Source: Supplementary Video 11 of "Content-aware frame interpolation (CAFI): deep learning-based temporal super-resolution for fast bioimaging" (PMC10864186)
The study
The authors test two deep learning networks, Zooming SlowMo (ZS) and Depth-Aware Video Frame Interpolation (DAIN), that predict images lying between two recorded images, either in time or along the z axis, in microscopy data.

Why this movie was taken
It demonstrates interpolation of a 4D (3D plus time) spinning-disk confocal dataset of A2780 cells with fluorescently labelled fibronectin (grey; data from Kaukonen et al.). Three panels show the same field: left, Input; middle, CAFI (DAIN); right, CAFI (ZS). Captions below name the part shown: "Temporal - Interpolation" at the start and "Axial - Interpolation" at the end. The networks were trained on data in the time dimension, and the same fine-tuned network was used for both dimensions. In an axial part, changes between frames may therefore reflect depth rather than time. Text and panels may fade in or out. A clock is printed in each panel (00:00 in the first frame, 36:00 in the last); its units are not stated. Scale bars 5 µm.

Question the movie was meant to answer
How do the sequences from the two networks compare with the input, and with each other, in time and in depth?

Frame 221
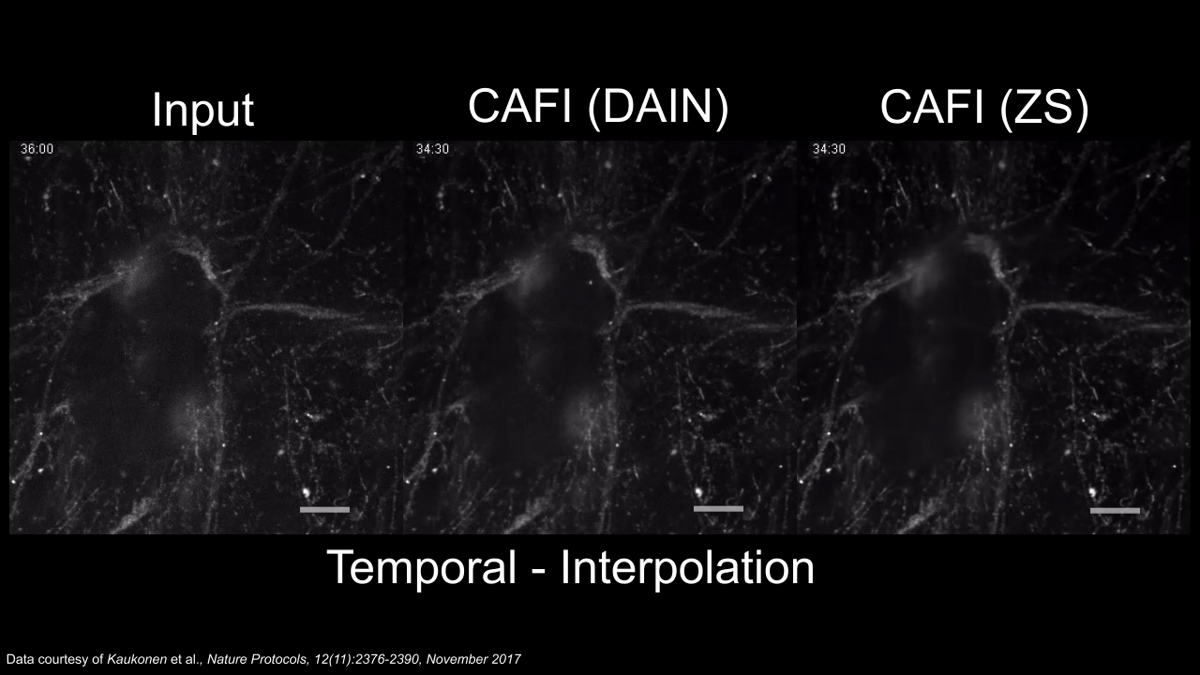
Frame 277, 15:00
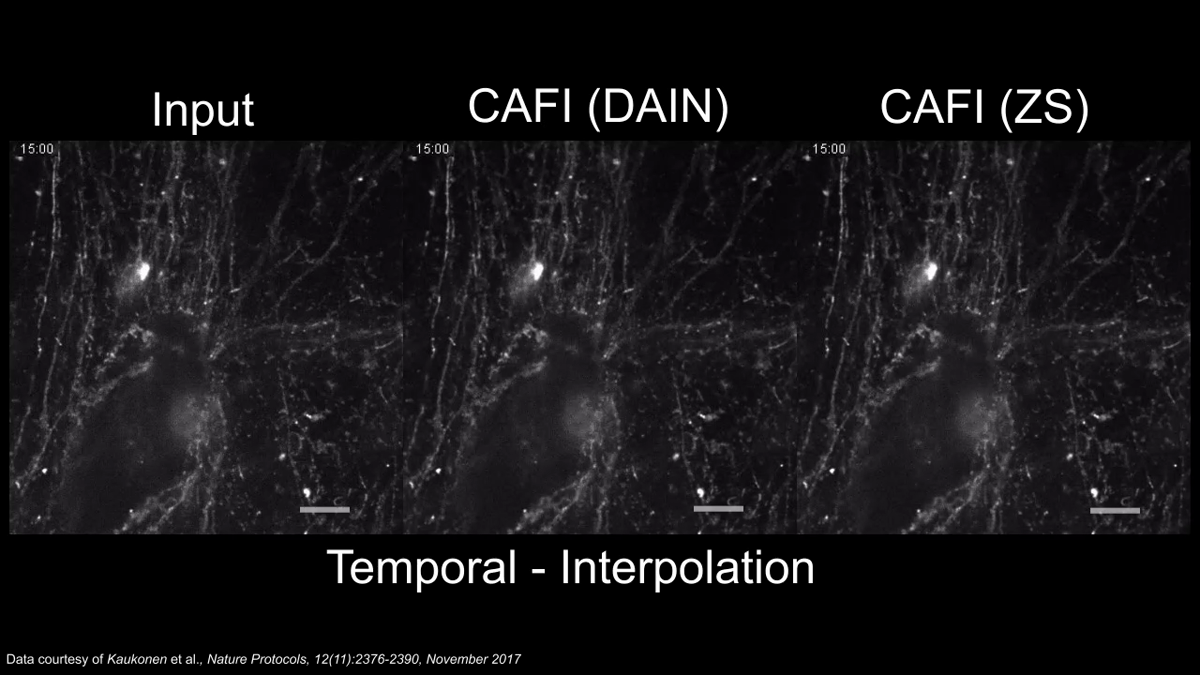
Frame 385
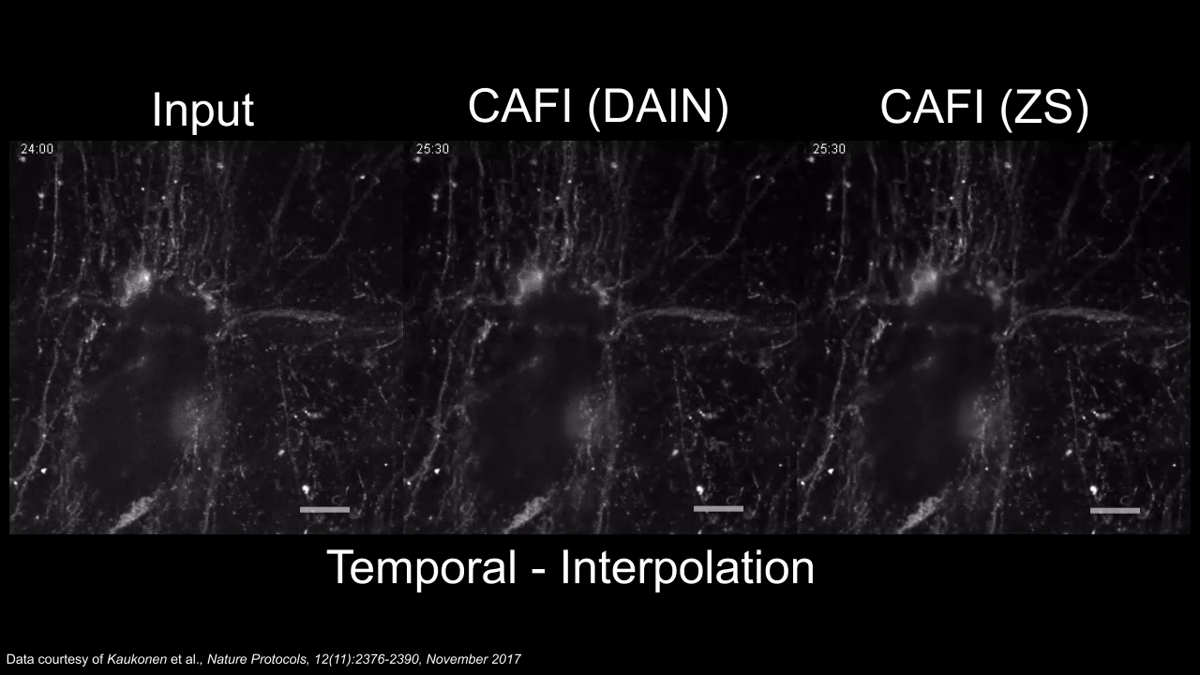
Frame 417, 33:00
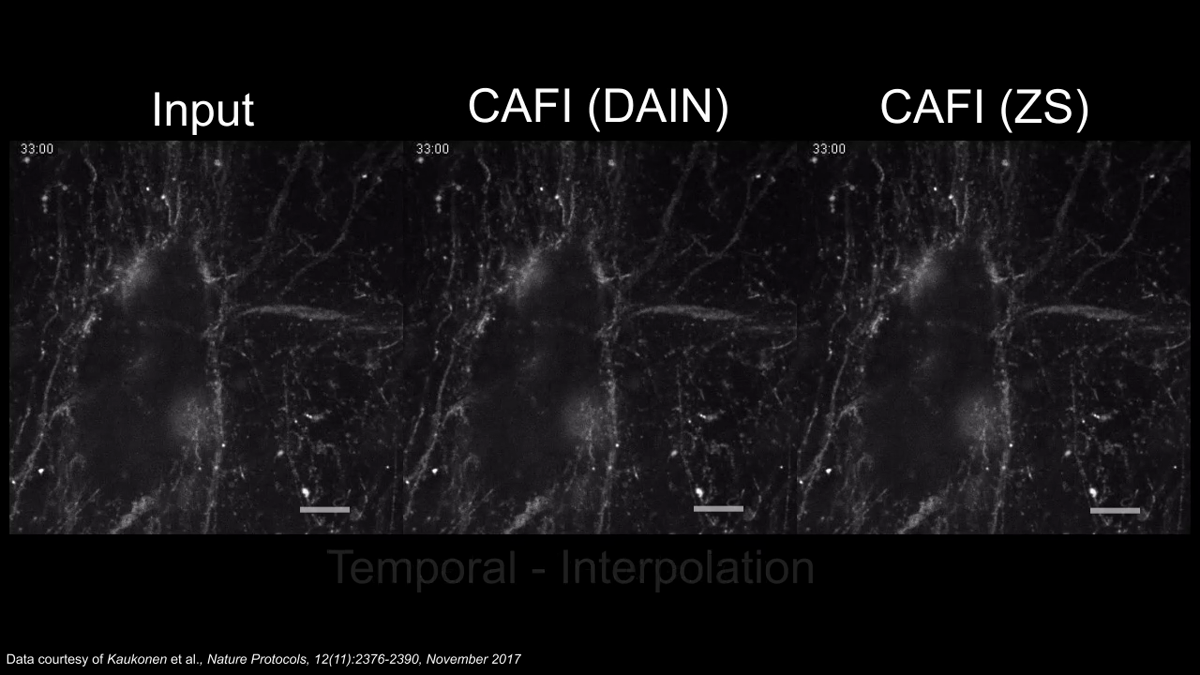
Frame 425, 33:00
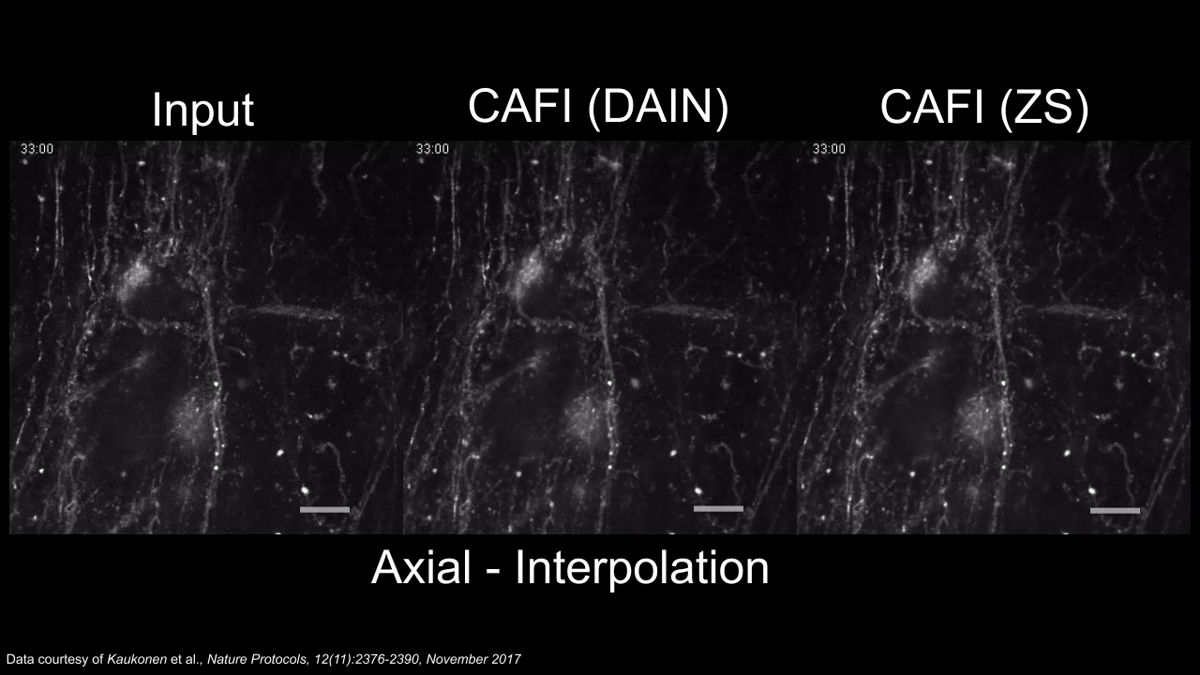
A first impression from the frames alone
Matrix at the rear and at the front appears to move in opposite directions through depth, as if the cell tilts the network. In the arc-and-cable layer (nearer the fan) the compact rear patch is strong from about 00:00 to 16:30 and mostly gone by about 22:30-25:30. In the temporal layer it is loose early and strongest at about 18:00-25:30, then weakens. At 33:00 it is strong in the layer further toward the transverse bundles. That order fits a rear bundle sinking away from the fan. The lateral cable follows the opposite order: it is clear in the temporal layer at about 22:30, but only faint in the fan-ward layer then, strengthening there by 34:30. Punctate matrix off the flank stays sharp, which argues against stage or focus drift. Inference: the cell lifts matrix at its front and depresses it at its rear, which would be a torque on the matrix that in-plane tracking would miss. Local bundling and unbundling in each layer is the main alternative. This is one event in one cell, and panel clocks and layers differ by up to one time step and half a slice.

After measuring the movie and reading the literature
Matrix sinks behind a cell, rises ahead
In one 3D recording of fibronectin around one presumed moving cell, one fibre bundle at the rear shifts about two optical slices one way in depth while one cable beside the front shifts about half to one slice the other way, and nearby specks stay almost still.

This is one event around one presumed cell, with no label, force readout, relaxed reference or second cell. The mechanism is therefore untested.

A dark void, presumably the cell, advances upward through a fibronectin mesh. The first reader proposed that matrix at its rear sinks away from the dense fan of fibres while a cable beside its front rises toward it, and read this as a torque.

The opposite depth shifts are seen in 1 of 1 event. Video 11 gives two adjacent recorded layers over time and one depth sweep; Supplementary Video 6 proved to be the next layer of the same event. The rear bundle's signal peaks first in the fan-side layer, then the middle, then the far layer. Matched to the index-10 stack, rear texture sat closer to the fan in 9 of 9 layer-times at index 6-8 (2.2-2.7 slices at index 6), with 0-4 px of sideways shift. The cable sat farther from the fan in 6 of 6 at index 7-8 (0.2-1.1 slices). One box of static puncta stayed within about 0.3 slice.

Several results weaken this. The smallest rear shift (+0.44) barely exceeds the puncta (+0.30). Cable matches before index 7 are poor and contradictory in sign. In a fixed box the cable brightens in the middle and far layers together, so its far-layer lead rests on viewing. Block-wise zone medians have wide spread. The rear is thus firmer than the cable, for which recruitment of other fibres remains possible. The reader's fade time was too early, and the sweep stamped 33:00 is the stack Video 6 stamps 30:00.

The torque reading is weaker. Rear-left matrix moves toward the fan, so the field is not a rigid tilt. The upper field shifts 1-2 slices at index 10-12, when the rear changes little in two of three layers. At index 10 the bundle's far part lies deeper than its bright end (a noisy trace), so sinking flattens it. I infer front pulling plus release of the rear; settling behind a thick cell body is the closest rival. 'Up' and 'down' are undefined because the coverslip side was not found.

The source figures and passages opened score interpolation only. The nearest opened papers report fibre recruitment with rear recoil (PMC6414652) and vertical pulling on flat gels (PMC3762859). The direct torque precedent could not be opened. What remains new is one case of opposite depth shifts in a fibronectin matrix. The original 4D data, a cell label and a relaxed reference would decide.

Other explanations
1. Active couple or torque, about 12%. For: opposite signs overlapping in time. Against: some rear-left matrix moves toward the fan, so the field is not a rigid tilt; the upper field moves 1-2 slices toward the fan at index 10-12, when the rear changes little. No test of force exists here.
2. Passive displacement by a thick cell body, with recovery behind it, about 20%. For: toward-fan shifts follow the void's edge. Against: the cable lies outside the void. Needs a membrane label.
3. Local bundling, unbundling or recruitment of other fibres, about 13%. For: cable strands converge in-plane at index 5-7; early cable matches are poor. Against: the same rear texture is matched across slices at r 0.85-0.90 in A at index 6-7. This rival is stronger for the cable than for the rear.
4. Sliding of a slanted bundle, about 5%. Against: 0-4 px in-plane shift at index 6-8; sliding along its own axis is not fully excluded.
5. Focus drift or sample tilt as the whole cause, about 2%. Against: puncta within about 0.3 slice. A small drift of that size could explain the smallest shifts (rear T at index 8).
6. Network artefact: excluded, recorded panels only.

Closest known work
Nearest opened: PMC6414652 (passages). Cells in 3D fibre matrices recruit and stretch fibres; trailing-edge failure lets the matrix recoil. Same: front recruitment and rear release. Differs: synthetic fibres; the passages describe motion along the fibre axis.
PMC3762859 (passages): Dictyostelium pull a flat gel up at front and back and push down under the centre. Same: out-of-plane matrix motion patterned along a moving cell. Differs: flat gel; front and back have the same sign.
What is left as new: only that, in 1 of 1 event in a fibronectin matrix, one rear bundle and one front-side cable shift in opposite depth directions.
Not opened: Legant et al. 2013 on out-of-plane rotational moments about focal adhesions (title in the reference list of PMC12914736; PMC3549134 not available), by title the direct precedent for a torque. PMC9098560 (abstract in search) follows 3D collagen fibre deformation during cancer cell migration. PMC7854660 and PMC4909212 (abstracts in search) image 3D matrix deformation. Kaukonen et al. 2017, the data source, was not found in the open collection, so it may describe this.

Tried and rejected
First image-to-clock assignment was wrong (two duplicated time points), replaced by 14 indices. Mean-minus-background intensity was dominated by neighbouring bright fibres. Frame-to-frame asymmetry agrees in summed sign (rear -1.33, cable +0.70, puncta +0.18 and -0.03) but has no unit, and other regions also move (front +1.01, upper left +0.92, left low +0.87, right flank -0.54). Jitter output was lost in a check and re-run in a check with 9 jittered boxes per point. Cable depth before index 7 is discarded for poor, contradictory matches. A rigid tilt of the whole field is rejected.

